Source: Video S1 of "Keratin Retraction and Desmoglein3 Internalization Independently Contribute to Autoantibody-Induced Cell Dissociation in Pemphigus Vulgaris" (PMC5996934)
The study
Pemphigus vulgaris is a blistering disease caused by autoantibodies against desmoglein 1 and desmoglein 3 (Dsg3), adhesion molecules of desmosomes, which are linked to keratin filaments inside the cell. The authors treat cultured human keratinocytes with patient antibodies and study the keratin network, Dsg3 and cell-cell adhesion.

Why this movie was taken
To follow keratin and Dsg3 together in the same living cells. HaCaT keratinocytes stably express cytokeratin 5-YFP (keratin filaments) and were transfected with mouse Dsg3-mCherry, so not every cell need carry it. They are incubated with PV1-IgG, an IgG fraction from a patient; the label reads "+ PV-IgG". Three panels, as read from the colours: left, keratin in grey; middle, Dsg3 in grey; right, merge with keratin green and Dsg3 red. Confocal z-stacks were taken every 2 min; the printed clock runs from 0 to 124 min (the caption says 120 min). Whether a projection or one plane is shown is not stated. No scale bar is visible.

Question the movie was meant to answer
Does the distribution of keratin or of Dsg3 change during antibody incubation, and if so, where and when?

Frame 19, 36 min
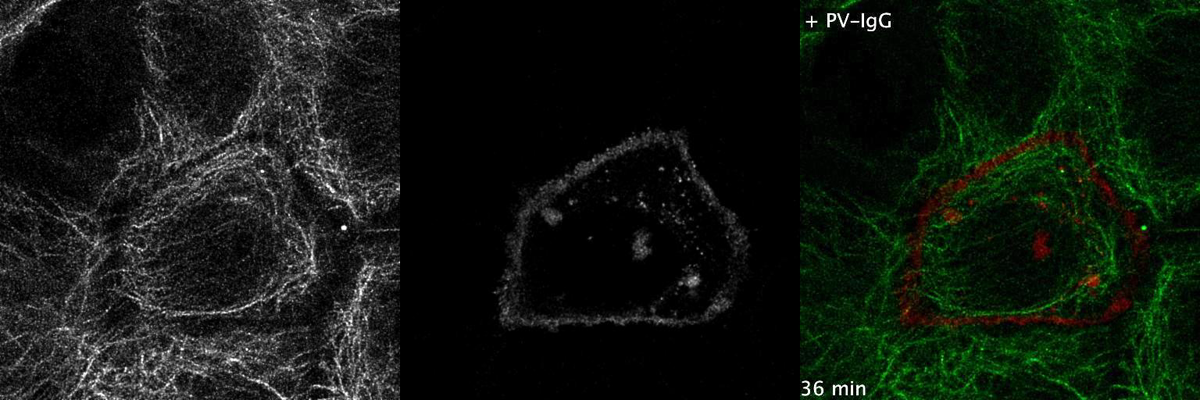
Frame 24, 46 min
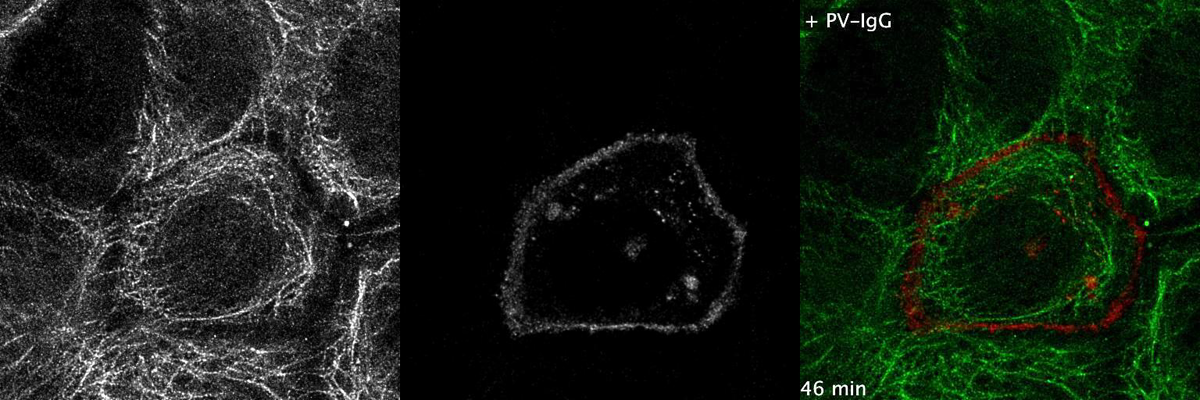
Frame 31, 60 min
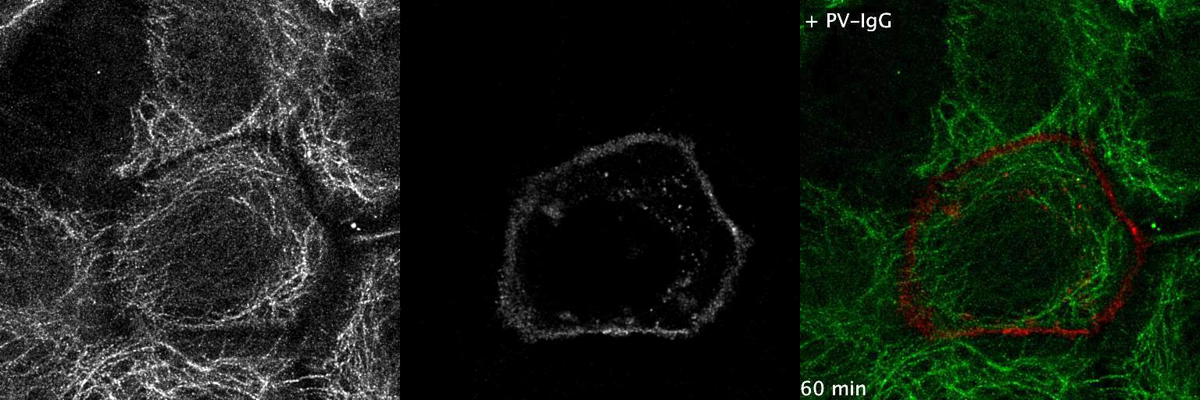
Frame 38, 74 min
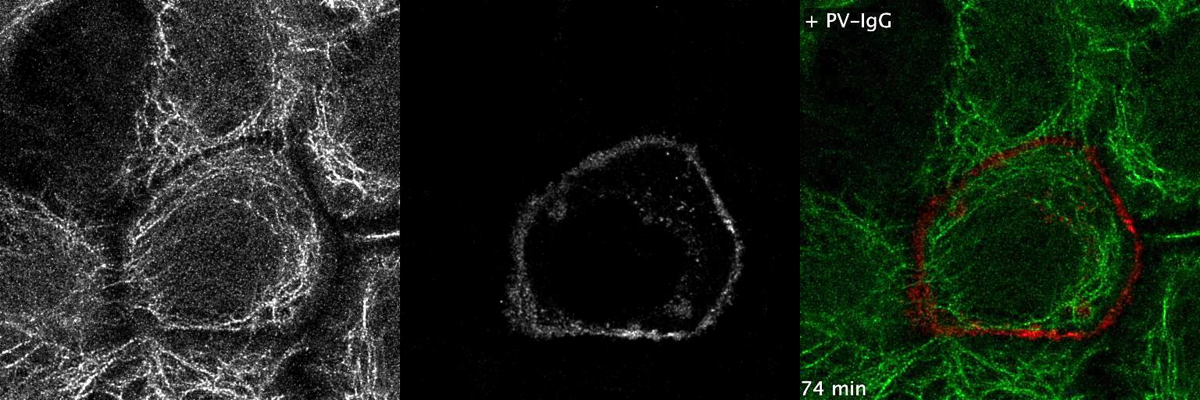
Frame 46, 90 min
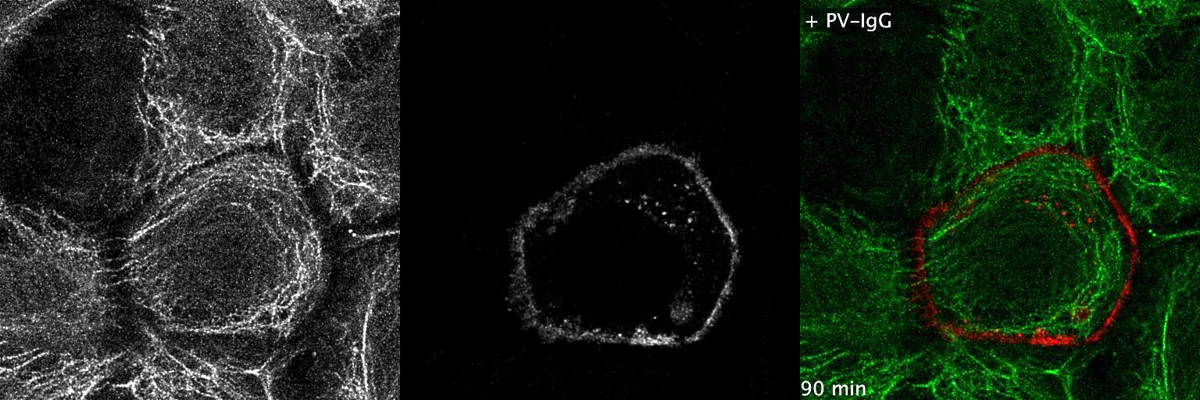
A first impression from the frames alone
A keratin thread reaching toward the central cell seems to shorten and thicken about when the Dsg3 point facing it goes blunt. Seen: a thin straight keratin-positive line appears at about 28-30 min. At 46 min a faint extension runs toward the central cell's keratin. By 56-62 min the line starts farther out, and it is thickest and brightest at about 62-76 min. The pointed Dsg3 corner facing it is sharp to about 62-64 min and smooth by 70 min. Later the line thins and the Dsg3 spot and corner return on nearly the same axis. Inference: this may be a keratin-containing tether or junctional cable under load that lost its attachment, recoiled, and was partly re-engaged. Alternatives are a cytokinetic remnant between the neighbours, a thin process from a cell outside the field, a keratin edge bundle of one neighbour, or a changing plane.

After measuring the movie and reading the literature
Keratin thread and cell corner part once
In one cell, once, the end of a straight keratin thread between two neighbouring skin cells and the pointed cell corner facing it drew apart over about eight minutes while the thread brightened; an ordinary keratin bundle at a cell edge, with rounding of the cell or a change of focus, is enough to explain it, and a snapping tether is not shown.

Missing tests come first: there are no z-stacks, membrane or desmoplakin labels, laser cuts or control-IgG movie, so attachment, load and antibody dependence are untested. What follows rests on one event in one cell.

Only the central keratinocyte carries red Dsg3; its neighbours show keratin alone. At the right, a straight keratin thread runs along the border between two neighbours and points at a Dsg3 corner. It is visible by 14 min. It brightens from 42 min, rises from 434 to 694 between 60 and 64 min, and fades after 98 min, without thickening. The corner is sharpest, 69-77 degrees, at 58-62 min, when the thread end lies within 2 px of it. By 70 min it measures 36 degrees and a gap of about 20 px has opened, both sides having withdrawn. Display gain does not explain this.

Is it a released tether? The parting takes about 8 min, brightening starts far earlier, and the supposed extension into the central cell at 46 min does not exceed noise. Thread and corner changes do not correlate. A new control speaks further against a local link: equally strong blunting near this corner is found in 5 of 58 time windows, 21 blunting steps occur around the outline, and two other places blunt at the same 66 min. The cell as a whole is rounding. The thread leaves the field, so its length is unknown.

The simplest reading is an edge keratin bundle, probably of the lower neighbour, ending at a three-cell corner; ownership is inferred from a dark upper and hazier lower flank. A focus change is the main rival: in Video S2 an edge bundle becomes an isolated line and then vanishes as the picture changes. The parting itself was seen in 0 of 1 other movie. Straight bundles also occur under Control-IgG at 0 h in Fig 2C.

All source figures were viewed. The paper reports peripheral keratin loss, late bundling and unchanged bridge numbers, and Fig 3A marks keratin loss at a three-cell corner in other cells, but not this event. The nearest opened paper, PMC7010626, already describes subcortical keratin bundling in HaCaT cells. What is left as new is a single timed parting, a modest new case of known keratin behaviour, with a true anchorage release possible but unlikely on this evidence.

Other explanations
1. Change of displayed depth as main cause, about 0.25. For: depth unstated; in Video S2 an edge bundle becomes an isolated line and disappears as the picture changes; three places on the outline blunt together at 66 min. Against: a neighbouring bundle and global keratin do not brighten at 62-66 min. Deciding test: z-stacks, not available.
2. Loaded tether that detached, recoiled and re-engaged, about 0.08. For: contact, alignment, two-sided withdrawal at 62-70 min. Against: about 8 min is slow for recoil; no continuity into central keratin above noise; brightening starts at 42 min; keratin in the window x335-398 rises (18,062 at 56 min, 26,005 at 64, 36,887 at 76); timing coincidence 0.086; weak re-engagement. Length and total keratin cannot be measured because the far end is off-field; attachment and load are untested.
3. Process of a cell outside the field, about 0.07. Cannot be excluded because the line leaves the frame; one-sided haze favours an edge.
4. Cytokinetic remnant, about 0.03. For: line between two cells with granules near its end. Against: several independently moving granules, present before the line; no division seen.
Chance coincidence of two slow changes fits any of these except 2.

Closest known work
Nearest: PMC7010626 (opened by keyword): in HaCaT K5-EYFP cells, subcortical filaments between desmosomes merge into thicker bundles, and thick keratin bundles lie in bridges of suprabasal cells. Same: cell line, keratin reporter type, edge bundling. Differs: no antibody, no bundle end parting from a corner in the passages read.
PMC5996934 (source, opened): peripheral keratin loss, late bundling, bridges; not this event.
PMC13558057 (opened by keyword): keratin depletion at tricellular junctions, then thick bundles in stretched epithelia, over hours. Differs: stretch, bundles crossing borders, slower.
PMC8932528 (opened by keyword): keratin rim, spokes and junction tension with plectin loss; no pemphigus.
Seen in searches, not opened: PMC7924876, PMC5868517, PMC4922016.
What remains new: one timed description of an edge bundle end and a Dsg3 corner drawing apart.

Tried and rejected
Thread continuity into the central cell at 46 min: not above an offset null. Coupling across the movie: no lagged correlation, and a window test of 0.086. The sector test uses the largest angle in each sector, so neighbouring corners can enter; it is a rough control. Display gain: rejected. Threshold artefact for end retraction: rejected with fixed threshold. Thickening: rejected. Mass conservation as a recoil test: invalid because the far end is off-field. Angles at 36 and 40 min in a check are mask failures, discarded. Automatic line fits before 14 min are noise.

